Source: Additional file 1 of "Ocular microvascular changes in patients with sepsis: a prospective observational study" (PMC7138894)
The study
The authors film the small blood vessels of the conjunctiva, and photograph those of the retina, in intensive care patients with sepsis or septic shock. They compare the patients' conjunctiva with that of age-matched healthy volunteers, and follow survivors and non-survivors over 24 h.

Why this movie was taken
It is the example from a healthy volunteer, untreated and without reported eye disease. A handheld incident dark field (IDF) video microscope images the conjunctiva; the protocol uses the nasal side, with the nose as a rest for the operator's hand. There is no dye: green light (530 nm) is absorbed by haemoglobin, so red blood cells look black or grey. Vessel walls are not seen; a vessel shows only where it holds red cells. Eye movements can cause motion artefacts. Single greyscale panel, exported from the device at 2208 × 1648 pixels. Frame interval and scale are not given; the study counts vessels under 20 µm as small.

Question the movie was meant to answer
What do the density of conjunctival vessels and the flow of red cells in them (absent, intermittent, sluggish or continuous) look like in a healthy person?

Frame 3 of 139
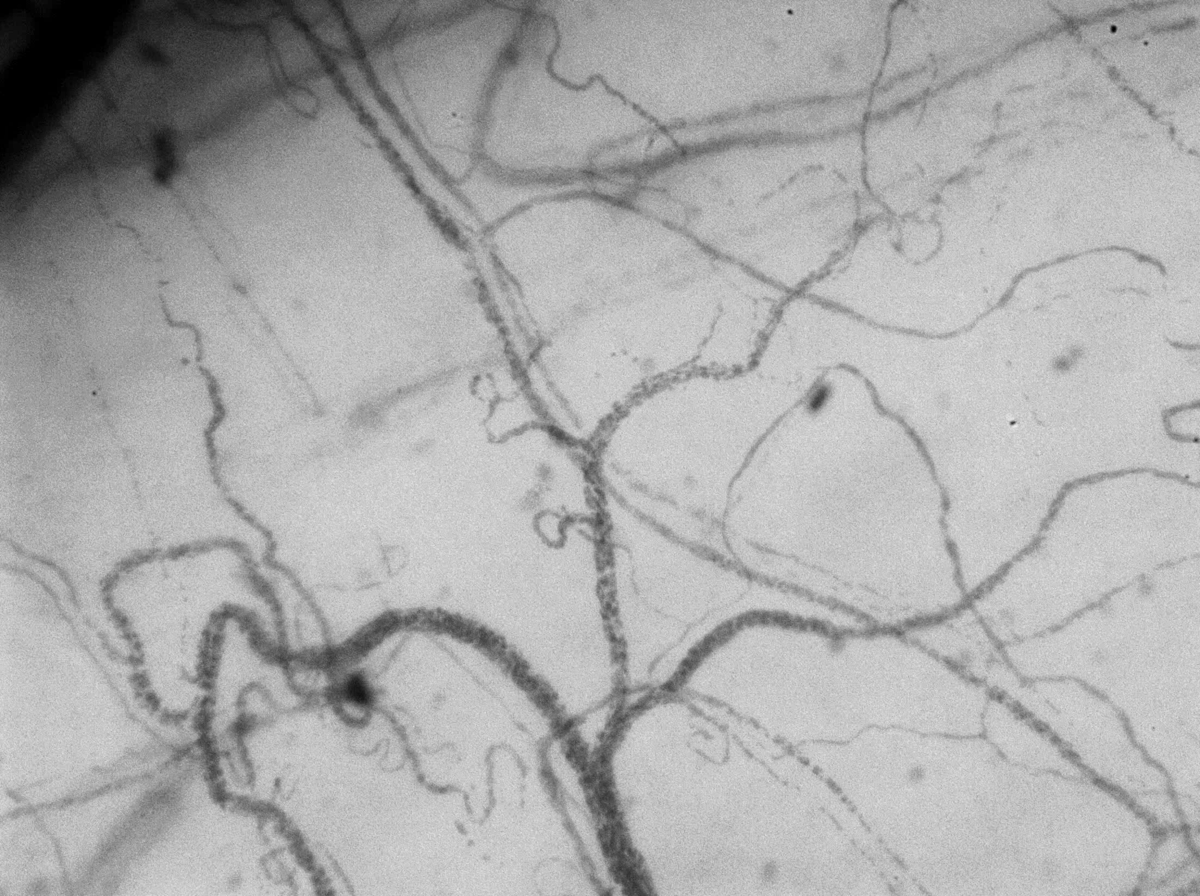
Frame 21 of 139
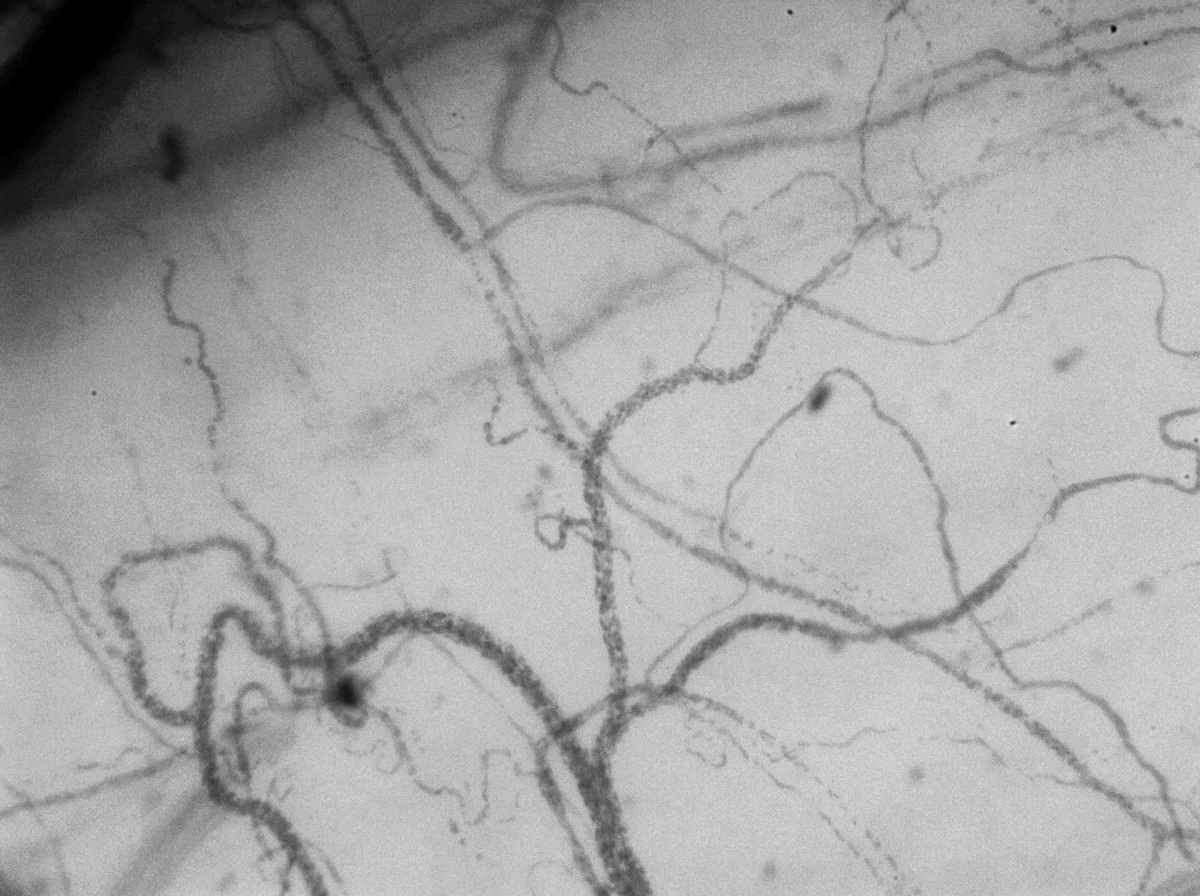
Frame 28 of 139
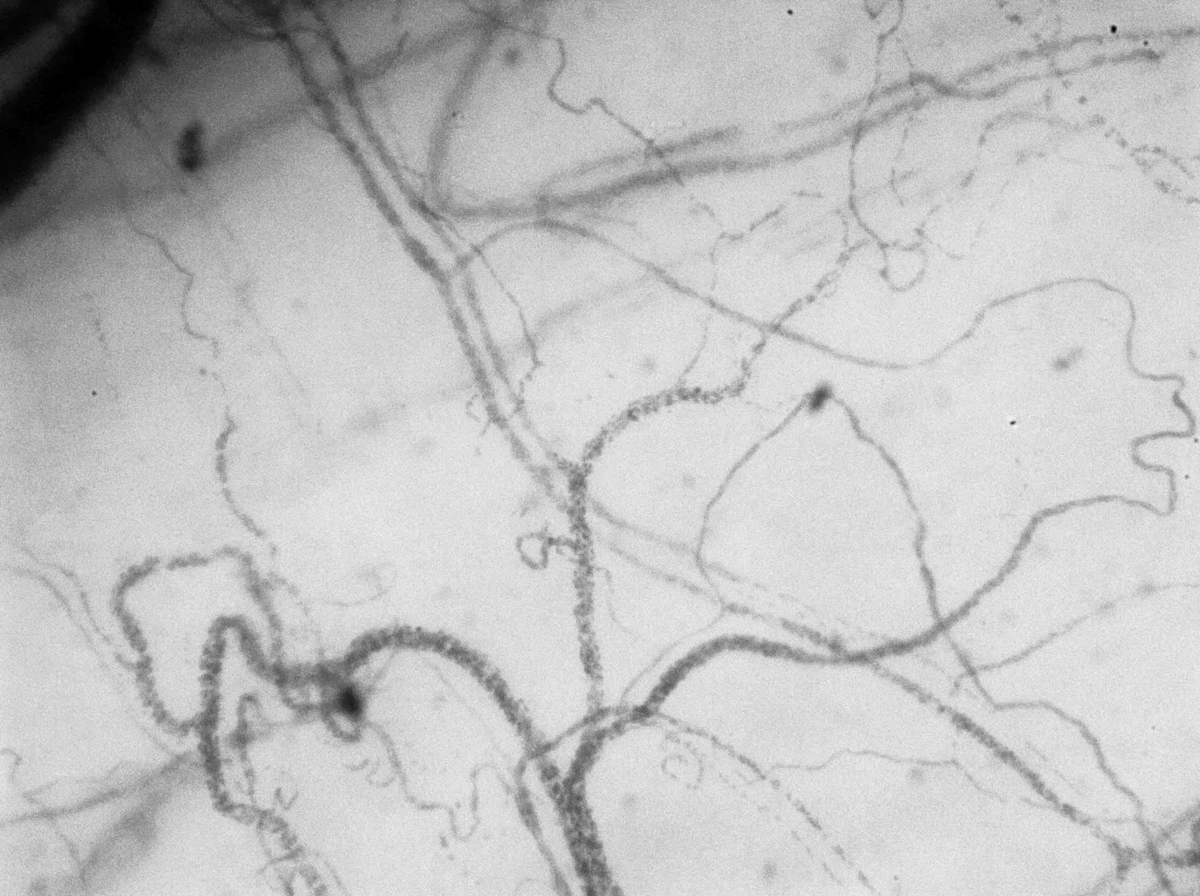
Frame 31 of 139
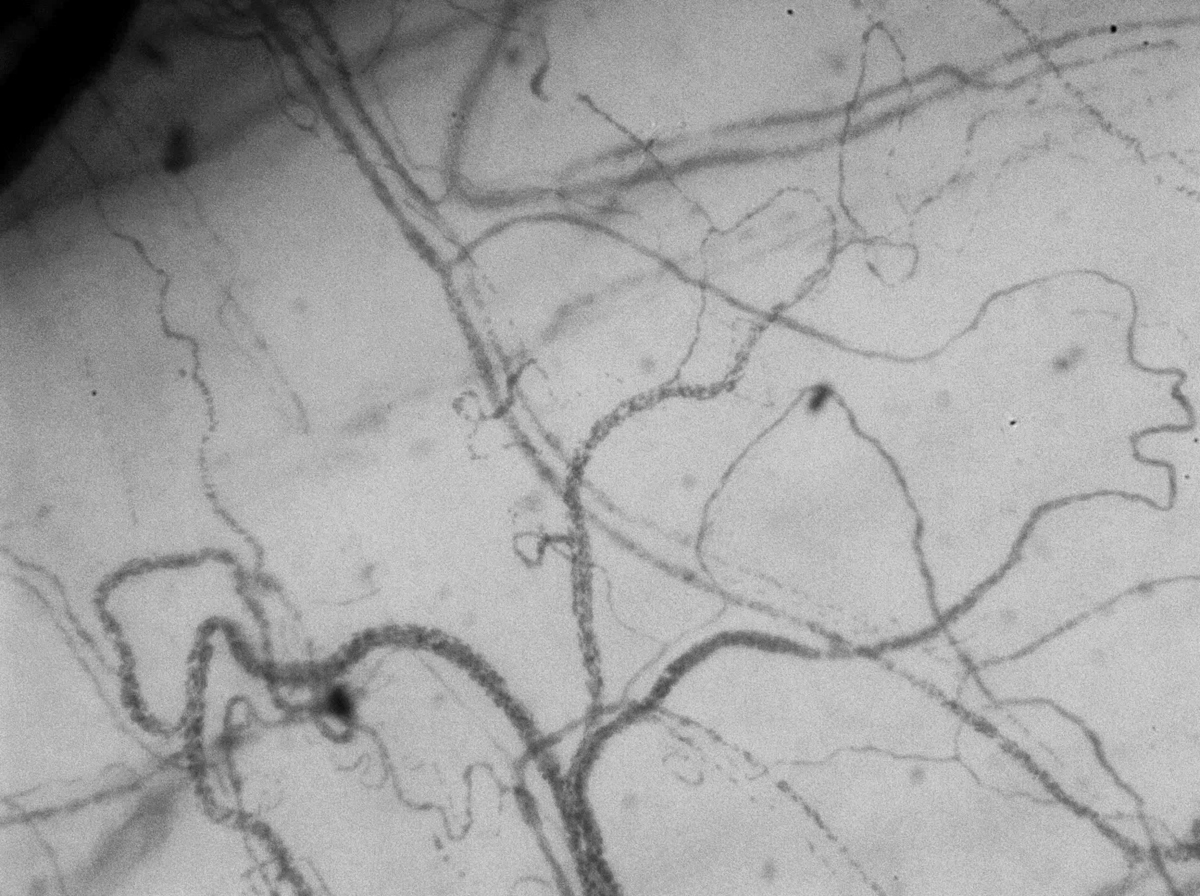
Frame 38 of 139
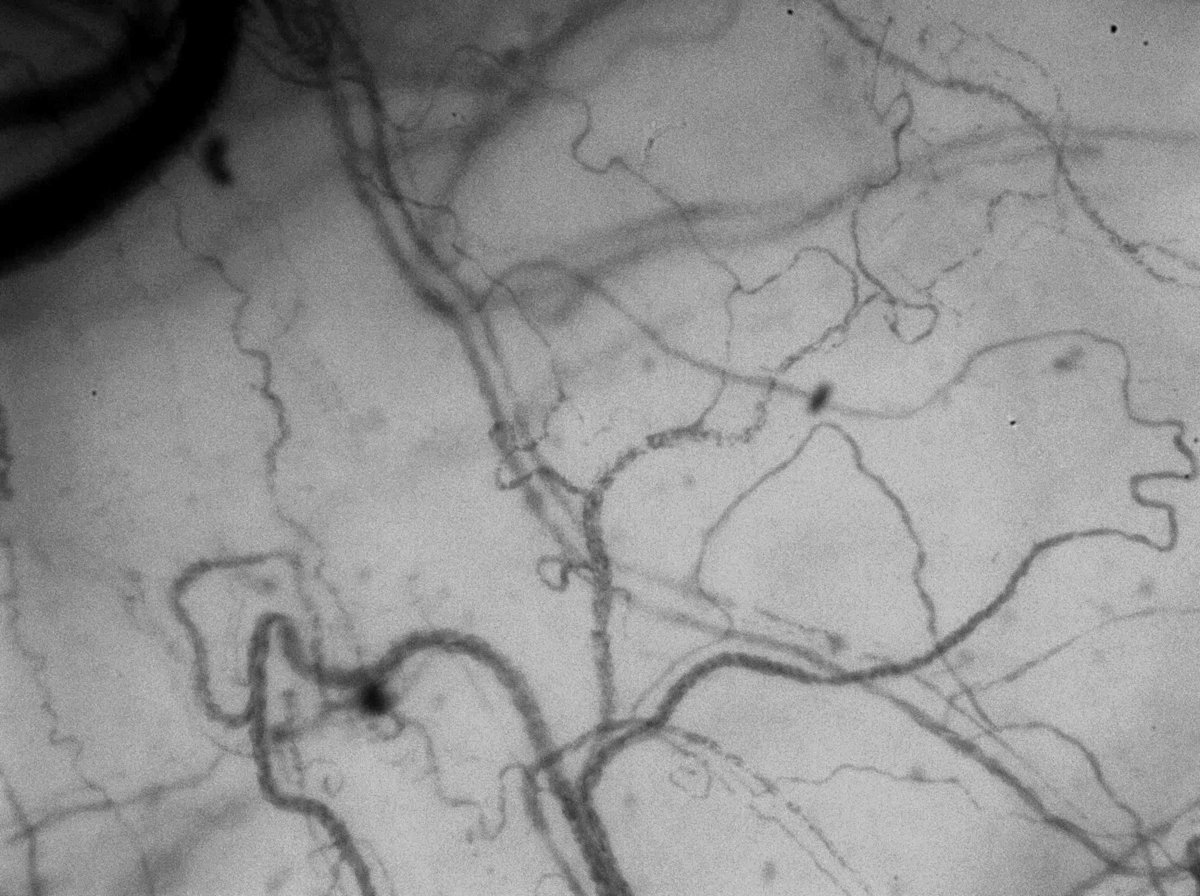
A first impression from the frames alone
Red-cell pulses in neighbouring small vessels do not share one rhythm. Seen: the far-side loop has gaps at about 8-21, stays continuous in the sampled frames 24-64, has several gaps at 67-95, then is continuous to the end. During the loop's quiet spell the winding vessel still swings between dense and sparse columns, and the hooked vessel sends trains down to its fork. Inference: a common cardiac or pressure pulse should modulate all three together, so the cause is more likely local, such as cell sharing at branch points upstream or arteriolar tone. The notes record the pulses but do not compare their timing.

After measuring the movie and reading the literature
Gaps in red-cell flow differ between neighbouring vessels
In one healthy eye, travelling stretches without red cells arrived at different times in three neighbouring small vessels (0 of 3 pairs showed a significant shared timing, in a record too short to exclude a weak one), as expected where red cells are shared out unevenly at branch points.

What could not be tested comes first. The cause of the gaps was not observed, because the feeding junctions were not measured. A shared heartbeat could not be tested, because the frame interval is unknown and the speed reference gave nothing usable. The movie is short, so a lack of correlation is weak evidence. The hook signal used in the tests still contains a tracking fault at frames 4-16.

Red cells travel in columns separated by clear plasma; here a stretch of plasma looks like a missing piece of vessel. The first reader saw that such gaps come at different times in three neighbouring conjunctival vessels and proposed a local cause.

The difference in timing is there. With each vessel stabilised separately, gaps appear as sloped streaks, that is, plasma travelling downstream. In the far-side loop they form two groups, up to about frame 24 and again at about 68-96. The hooked vessel has five, and four of these fall in the loop's quiet spells. The winding vessel receives sparse columns at about 5-7, 21-24, 91-93 and 101-105. One part of the original claim fails: at frames 29-53, in the loop's quiet spell, the winding vessel is steadily dense.

As a control, upstream and downstream stretches of one vessel were compared. A transit lag was significant in two of three vessels here (loop r 0.66, p 0.02; winding 0.49, p 0.01; hook p 0.07). Between vessels, none of three pairs was significant (p 0.23-0.68), but only loop against winding joins two vessels that pass the control. In the two septic movies five of eight vessels pass; among those, none of four pairs is significant. Of all twelve septic pairs, one is borderline at p 0.05. Nothing here is specific to health or sepsis.

Other evidence goes against a clean reading. Three of five hook gaps start directly after an eye-movement episode, so movement may disturb flow. Loop and winding vessel also have partly overlapping dense and sparse spells.

The likeliest cause, by inference, is uneven sharing of red cells at branch points, which gives each path its own sequence of cells and gaps. This is described in brain capillaries (PMC6750893), and healthy human retinal capillaries also vary in time (PMC10169832). What is new is only the timing of single gaps in the conjunctiva. The argument that a heartbeat should make gaps coincide is weak, since a pressure pulse mainly changes speed. Neither the text parts read, both figures nor the supplement report gap timing.

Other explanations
1. Local arteriolar tone: about 10%. For: loop gaps come in two groups with quiet spells between. Against: no direct evidence; 139 frames of unknown interval are too short to show such cycles.
2. Eye movement disturbing flow or the reading: about 10%. For: 3 of 5 hook gaps and the loop gap near 70 start just after motion episodes; winding dips at 57 and 69-71 do too; motion episodes recur every 7-17 frames. Against: these gaps are sloped and travel, unlike the flat dark rows of motion frames; hook gaps at 30 and 60 and loop gaps at 3, 8, 16, 81, 95 do not start directly after one. Coupling was not tested statistically.
3. Slow shared modulation: about 5-10%. For: loop and winding vessel are both quiet or dense at about 29-53, and both show gaps at about 1-24 and 81-95. Against: r 0.32, p 0.39, with only two loop groups.
4. Common cardiac pulse: cannot be excluded for speed. The venule speed used as reference was scattered and its correlation undefined; winding speeds may contain registration slip. The first reader's premise is weak: a pressure pulse need not create gaps.

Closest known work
Nearest: PMC6750893 (opened in passages). Mouse cortex in vivo and simulation: capillary flow fluctuates in time; unequal red-cell partition at bifurcations makes haematocrit heterogeneity, and daughter velocities can vary in opposition. Same: locally generated, unsynchronised fluctuation. Differs: brain; velocities at a junction, not gap timing in separate vessels.
PMC10169832 (opened in passages): healthy human macula by OCT angiography; spatial and temporal variation highest in capillaries. Same: healthy human capillaries vary in time. Differs: coefficient of variation, no single gaps or cross-correlation.
Search entries only, not opened: PMC7571285, PMC6941945, PMC11480766 (red-cell partition in artificial networks), PMC6451216 (mean conjunctival velocity, healthy).
Left as new: only the timing of individual gaps in human conjunctival vessels, in one healthy and two septic movies.

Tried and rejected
Not run: hook test with frames 4-16 removed; statistical test of gaps against motion episodes; longer lags in the septic movies (call budget nearly spent). Cannot be run: heart-rate peak (no frame interval or pulse record); upstream junctions (not measured).
Failed: whole-frame registration after frame 112; patch tracking on hook and winding vessel, replaced by vessel-tube tracking; first hook path strayed onto a deeper vessel; composite-template hook tracker; venule speed as pulse reference; timeouts or errors. Apparent flow reversals in the winding vessel (108-110, 132-134) are not claimed. Searches 14, 18, 19, 23, 24, 36 gave no closer paper.

